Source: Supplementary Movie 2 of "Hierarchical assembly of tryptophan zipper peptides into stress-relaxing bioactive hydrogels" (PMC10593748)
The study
The authors design a synthetic peptide hydrogel and test it as a 3D culture material. One test compares human intestinal organoids grown in it, with or without added laminin, with organoids grown in Matrigel.

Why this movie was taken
It is the Matrigel condition of a set of four (the others are pure Trpzip, Trpzip with low laminin and Trpzip with high laminin). The organoids come from adult stem cells in rectal biopsies of people with cystic fibrosis, homozygous for DF508-CFTR. After 6–7 days of culture they were seeded in small Matrigel droplets and given forskolin, which activates the CFTR channel, together with the CFTR modulator Trikafta. Single brightfield view, no colour marker visible; Calcein AM was used for viability in this assay. One image every 10 min for 90 min; clock at top left of the first frame. Scale bar 200 µm.

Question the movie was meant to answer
Does the size or shape of the organoids change over 90 min of treatment, and do all of them behave alike?

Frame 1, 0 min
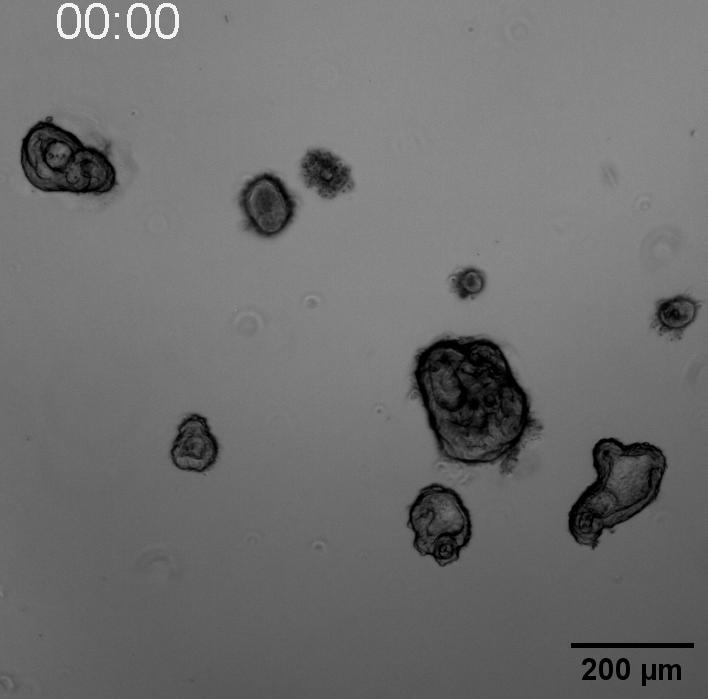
Each organoid is a closed sac of rectal epithelium, one cell layer thick, grown from adult stem cells. Its apical side faces a sealed lumen and its basal side faces the Matrigel. Forskolin stimulates adenylyl cyclase, and the resulting cAMP activates protein kinase A, which opens CFTR in the apical membrane. Chloride and bicarbonate then pass into the lumen, sodium and water follow, and the trapped fluid stretches the wall. In F508del homozygotes most CFTR misfolds and is degraded before reaching the surface. Trikafta's two correctors (elexacaftor, tezacaftor) help it fold and traffic, and ivacaftor holds the channel open longer; in airway cells elexacaftor also acutely raises channel activity (PMC8494914). Swelling therefore reads out rescued CFTR function, provided the epithelium is sealed and the matrix yields.

At 0 min the organoids look largely uninflated, as expected with little fluid secretion. The bent organoid has a clear lumen inside a thick wall, roughly 20-25 µm, consistent with tall, unstretched columnar cells, and it keeps its lobes rather than rounding up. The largest, about 220 µm long, is folded inside, perhaps with several lumens. The double organoid, about 170 µm long, joins two thick-walled lobes. The rest are compact sacs from about 55 to 135 µm, some with cell debris attached. One ragged, granular cluster shows no clear lumen and is probably dying, so it may not respond. This mixed start makes unequal swelling likely.

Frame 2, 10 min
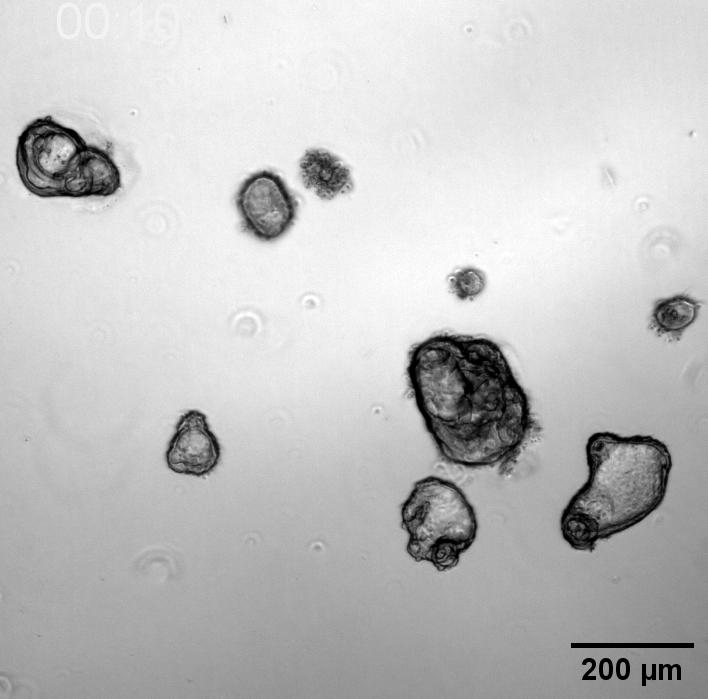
The organoids have begun secreting fluid, and most are already pushing outward as their lumens open. The bent and lobed organoids gain about a third in projected area, the pear-shaped one about a quarter, the double about a fifth and the oval about 15%, so the Matrigel yields to them from the start. In the bent organoid the wall thins from over 20 to about 15 µm around a much wider lumen, so its columnar cells are probably being stretched shorter and broader. The largest gains only about 7% in area while one internal compartment enlarges, so it may be unfolding before it expands. Overall lighting also rose, so I rely on edges rather than lumen brightness.

A response within 10 min suggests that CFTR was already at the apical membrane. In other F508del organoid assays the correctors are given 24 h beforehand, and only forskolin and ivacaftor are added acutely (PMC10572896). These organoids may have been pretreated in the same way, though the background does not say.

Of the two smallest organoids, the far one already widens by about 5% while the nearer one barely changes. The ragged cluster stays the same size and probably lacks a sealed lumen.

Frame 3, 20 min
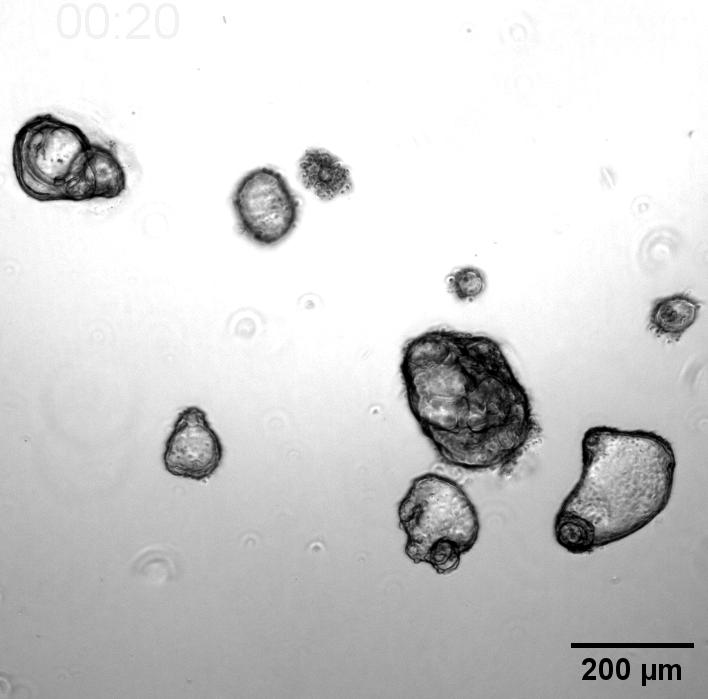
Secretion continues, and the organoids keep pushing outward into the Matrigel. The bent organoid grows from about 177 to 194 µm across and its inner curve flattens; the small pocket at its upper corner persists against the stretched main wall. The thinned epithelium shows a fine mottling, probably cells seen face-on. Its lower bud stays thick-walled: a small radius carries less wall tension at the same pressure, and crypt-like cells there may also be stiffer.

The oval, pear-shaped, lobed and double organoids each widen by about 6-10%. The largest organoid now gains faster, about 10% in area, as its internal compartments open; this supports unfolding before expansion. Growth in these separate organoids fits continued CFTR-driven fluid entry, since cell division would be too slow.

The two smallest organoids are swelling too, the nearer by about 4-5% in diameter and the far one by about 3%, so both probably have sealed lumens and some working CFTR. Only the ragged cluster fails to respond.

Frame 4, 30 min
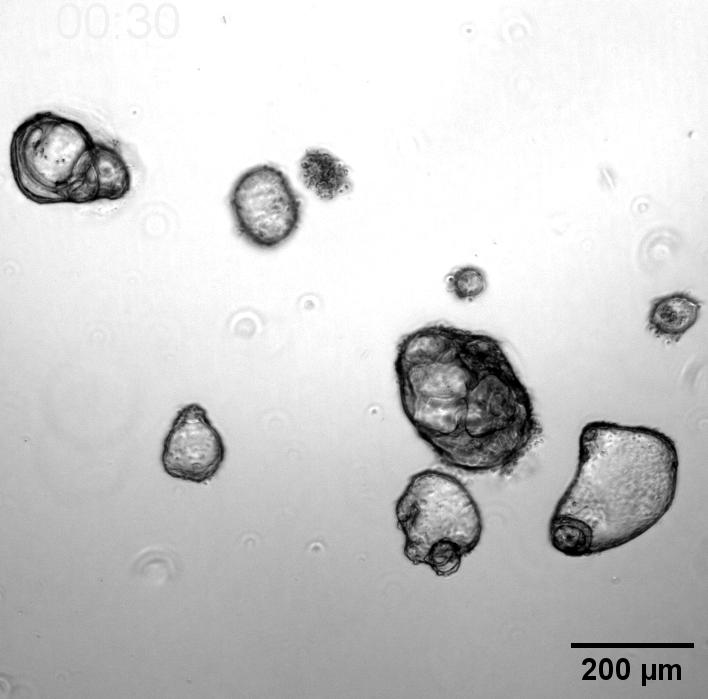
Fluid secretion continues at a similar pace, and the responding organoids stretch in most directions around nearly fixed centres, so the Matrigel is still yielding. The bent organoid widens from about 194 to 205 µm, and the lobed, pear-shaped, oval and double organoids each gain roughly 6–10%. If depth grows equally, that means about 20–30% more volume in 10 min, which requires CFTR to remain open and the epithelium to hold its seal.

The largest organoid gains about 5%, while its inner compartments round up against one another with sharper, thin partitions between them. Several lumens, or deep epithelial folds, are probably filling side by side. The bent organoid keeps its concave side, its rounded corner pocket and its thick-walled lower bud, so pressure has not erased its uneven wall mechanics.

The two smallest organoids keep swelling more slowly, each by about 3-4% in diameter, and the ragged cluster does not grow.

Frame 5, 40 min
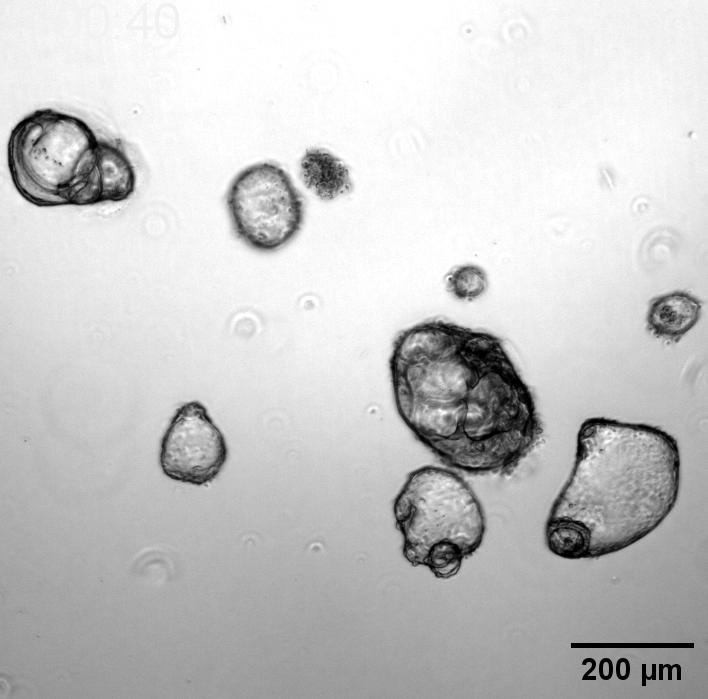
Secretion continues, but the organoids are expanding a little more slowly relative to their size. The bent organoid widens from about 204 to 213 µm, and the other responders gain roughly 4–6%, compared with 5–10% in the last interval. For the pear-shaped, oval and double organoids this need not mean that CFTR is closing: if depth follows width, each adds nearly the same volume as in the previous 10 min, as expected when a steady inflow fills a larger lumen. The bent organoid adds about a fifth to a quarter less volume than before, so its net inflow is probably falling. Rising wall tension, Matrigel resistance or leak could do this, and the frames cannot separate them.

The largest organoid widens by about 10 µm. A crescent-shaped space along one flank broadens between its outer wall and the inner compartments, which fits fluid filling separate lumens or the recesses between folds. The double organoid's larger lobe balloons against its smaller neighbour, yet the cleft between them persists. The bent organoid likewise keeps its concave side, corner pocket and thick-walled bud.

The two smallest organoids again gain about 3-4% in diameter, so both are slow but steady responders. The ragged cluster remains unresponsive.

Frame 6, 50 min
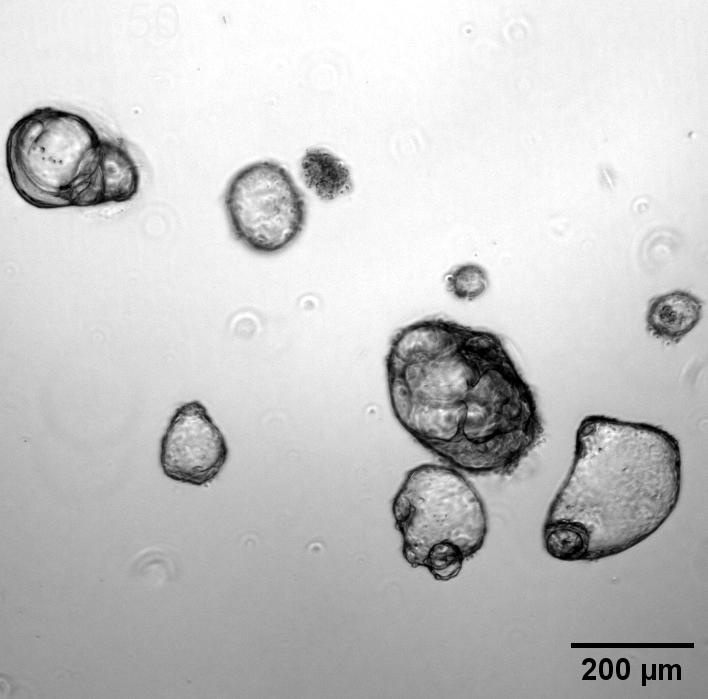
Fluid secretion still outpaces any leak or reabsorption in most of the organoids, but the responders are beginning to diverge. The bent organoid widens by only about 3%, from roughly 213 to 220 µm, while the oval and lobed organoids gain about 4-5% and both lobes of the double organoid still expand. The pear-shaped organoid, by contrast, has almost stopped: its outline gains only about 1% in area. Its inflow may now be balanced by leak or wall resistance, or its epithelium may be losing tension; one interval cannot separate these. Because its neighbours keep growing, a drug effect fading throughout the droplet is unlikely.

The largest organoid gains about 5% in area, mainly through its free flank, while its internal partitions persist. It and the lobed organoid narrow the gap between them, probably squeezing the Matrigel there.

The two smallest organoids each widen by about 2%, slowing like the larger ones, so they are still secreting. The ragged cluster remains unchanged.

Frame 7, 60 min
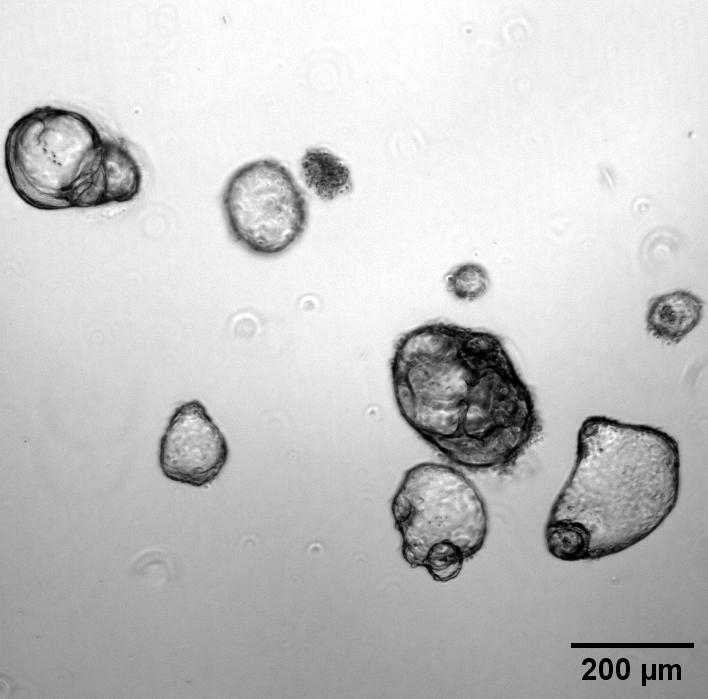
The largest organoid has reversed: it is now losing lumen fluid faster than it secretes it. Its projected area falls by about 8-9%, roughly 12–13% in volume if depth follows. Its wall retreats on several sides, reopening the gap to the lobed organoid, while its internal partitions persist. A leak through strained junctions or a small tear is the likeliest cause, with wall tension and Matrigel recoil driving fluid out. No breach is visible, however, and active contraction is possible. The debris fringe on its lower flank looks wider, either left behind by the retreating wall or newly expelled.

The bent organoid also reverses, losing about 4% in area, or roughly 6% in volume. Two neighbours shrinking in the same 10 min could be coincidence or a shared disturbance. The oval organoid still gains about 4-5% in width, and the lobed and double organoids gain slightly, which argues against CFTR closing throughout the droplet. The pear-shaped organoid also widens by 1-2%, so its earlier pause was not a firm plateau. The two smallest organoids gain only about 1-2%, and the ragged cluster remains unchanged.

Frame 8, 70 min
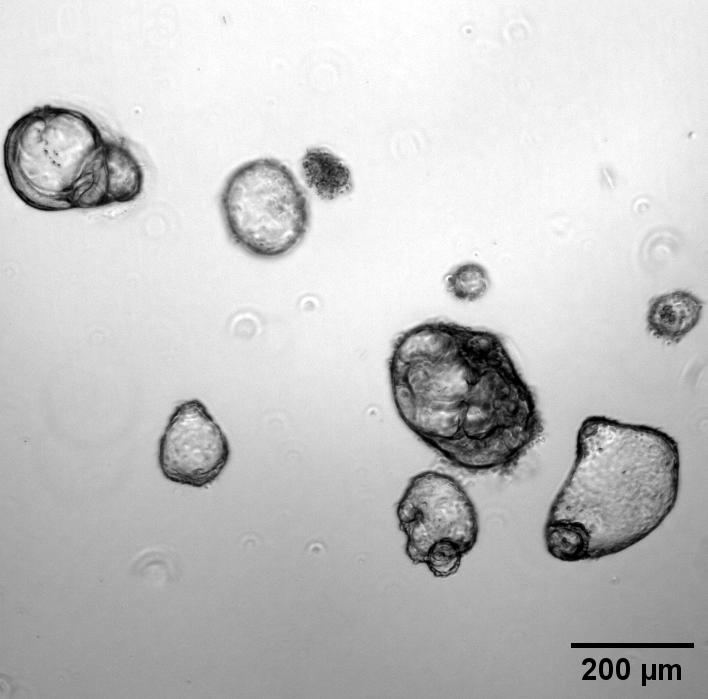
The lobed organoid has now collapsed, losing lumen fluid much faster than it can secrete it. Its main sac narrows from about 154 to 129 µm and also shortens; its projected area falls by a quarter, about 35% less volume if depth follows. The wall looks thicker and more crumpled, as expected when stretched cells recoil, and the pocket on its flank folds inward. Its round lower bud shrinks less, by roughly 7-10% in diameter, so that bud may hold a separate lumen. A leak through overstretched junctions or a small tear is the likeliest cause, though no breach is visible; absorption alone would probably be too slow.

The largest organoid has stopped shrinking and regains about 3% in area, so it probably regained some of its seal while CFTR stayed active. The oval organoid still gains about 3-4% in width, and the pear-shaped and double organoids gain 2%, so secretion persists across the droplet. The bent organoid stays at the smaller size it reached at 60 min: that loss was real, but it has not continued. The far small organoid loses about 2% in diameter, its first shrinkage, while the nearer one still gains about 1%. The ragged cluster remains unchanged.

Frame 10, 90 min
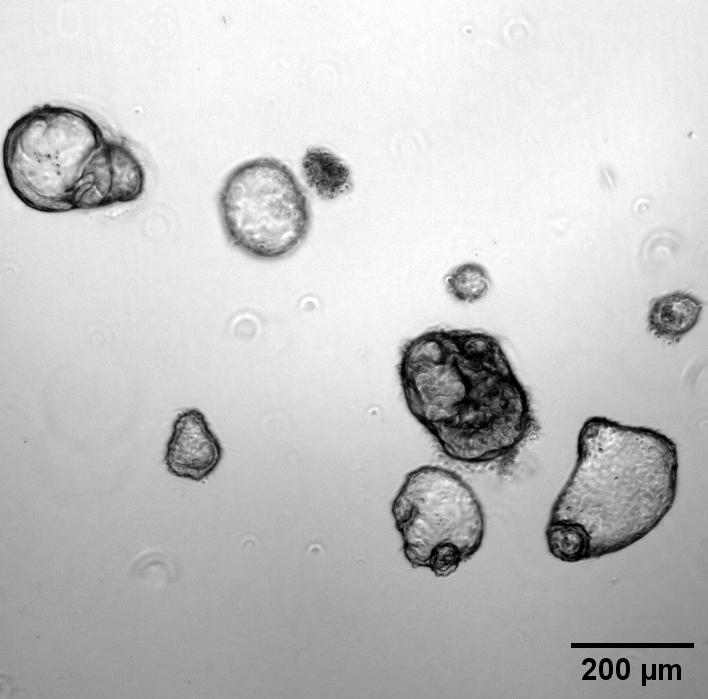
Leakage and secretion now compete in each organoid on its own schedule. The pear-shaped organoid has collapsed, from about 113 to 91 µm wide, roughly 45% less volume if depth follows. Most of the loss came in the first 10 min of this interval, and its wall has thickened and puckered as stretched cells recoil. The largest organoid held its size until 80 min, then lost about 15% of its area by 90, with its inner compartments crowded together, so any regained seal failed. Debris stays in place beyond its retreating flank, suggesting it was left behind in the Matrigel.

The lobed organoid instead refills, from about 129 to 147 µm, gaining 11% and then 8% in area, and its wall smooths. It must have regained enough of a seal while CFTR kept secreting, so its collapse was a reversible fluid loss rather than death. Its round bud goes on shrinking meanwhile, which favours a separate lumen there. The oval organoid gains about 3% and then levels off, and the double organoid barely grows, so inflow and losses are probably nearing balance. The bent organoid holds until 80 min, then loses another 4% in area. The far small organoid shrinks by a further 2-3% in diameter while the nearer one gains about 2%; the ragged cluster remains unchanged. Final size therefore reflects leakage history as well as CFTR activity.

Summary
Forskolin raises cAMP, which opens CFTR; Trikafta helps F508del-CFTR reach the apical membrane and stay open. Chloride and bicarbonate enter the sealed lumen, sodium and water follow, and the epithelium stretches against the Matrigel. By 10 min lumens had widened, the bent organoid's wall had thinned, and most responders had already pushed outward, the bent and lobed ones by about a third in area. Proportional growth then fell, early in the bent and pear-shaped organoids and by 40 min in all responders. Estimated volume gain stayed nearly steady to 40 min in the pear-shaped, oval and double organoids, as expected when a steady inflow fills larger lumens.

Growth then diverged. The bent organoid peaked at 50 min, lost about 4% of its area by 60, held, and lost another 4% by 90. The oval one kept growing, from about 85 to 142 µm wide, levelling off after 80 min. The largest shrank at 60 min, recovered slightly, and shrank more strongly between 80 and 90. The lobed one collapsed at 70 and had partly refilled by 90, and the pear-shaped one collapsed at 80 and shrank further by 90. Only the lobed organoid clearly collapsed and refilled. The two smallest swelled slowly to about 45–50% more area; the far one peaked at 60 min and then shrank a little. Only the ragged cluster failed to swell.

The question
Both size and shape change, and the organoids do not behave alike. The 0, 20 and 40 min frames show every organoid except the ragged cluster enlarging. The oval organoid and the double organoid's larger lobe become rounder, while the bent one keeps its concave side. The 60, 70, 80 and 90 min frames show continued growth, plateau and collapse side by side. The movie answers the question clearly for this field. In the companion movies, given the same treatment, two organoids in high laminin steadily double in area, while those in pure Trpzip or low laminin shrink by roughly 10–25%. Swelling therefore depends on the matrix, as expected if polarity decides which way fluid is pumped, and treatment and imaging alone do not cause it. The drug effect is only partly supported: without untreated or CFTR-inhibited organoids, the movies cannot separate forskolin from Trikafta or prove that CFTR carries the fluid. Widths also miss changes in depth.

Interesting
1. Volume loss comes in abrupt steps and is mostly asynchronous: the largest, lobed and pear-shaped organoids collapse at different times, and one refills. The bent and largest organoids, however, both shrink at 50–60 and at 80–90 min, perhaps by chance or through a shared disturbance. The two high-laminin organoids that double show no such collapse. Strained junctions or small tears probably leak and reseal; contraction is possible. The volume loss is clear, the cause uncertain. Lumen-injected fluorescent dextran with faster 3D imaging would show leakage; myosin inhibition would test contraction.

2. The lobed organoid's round bud shrank less than the main sac when that collapsed, then kept shrinking as the sac refilled, losing about 15% of its diameter between 60 and 90 min. Opposite trends suggest two separate lumens. I am moderately sure; focus could mislead. Dye injected into one lumen, with confocal imaging, would show whether they connect.

3. Proportional swelling does not follow size. The two smallest organoids and the folded largest one each peak at about 45–50% more area, while the five mid-sized ones at least double. High surface-to-volume ratio should favour the smallest, so they may have less functional CFTR, stiffer walls or poorer seals; attached debris also inflates their starting outlines. Confidence is low, with two small examples. Apical CFTR staining, wall thickness and swelling rate could be compared across many organoids of different sizes, with Calcein AM to check viability.

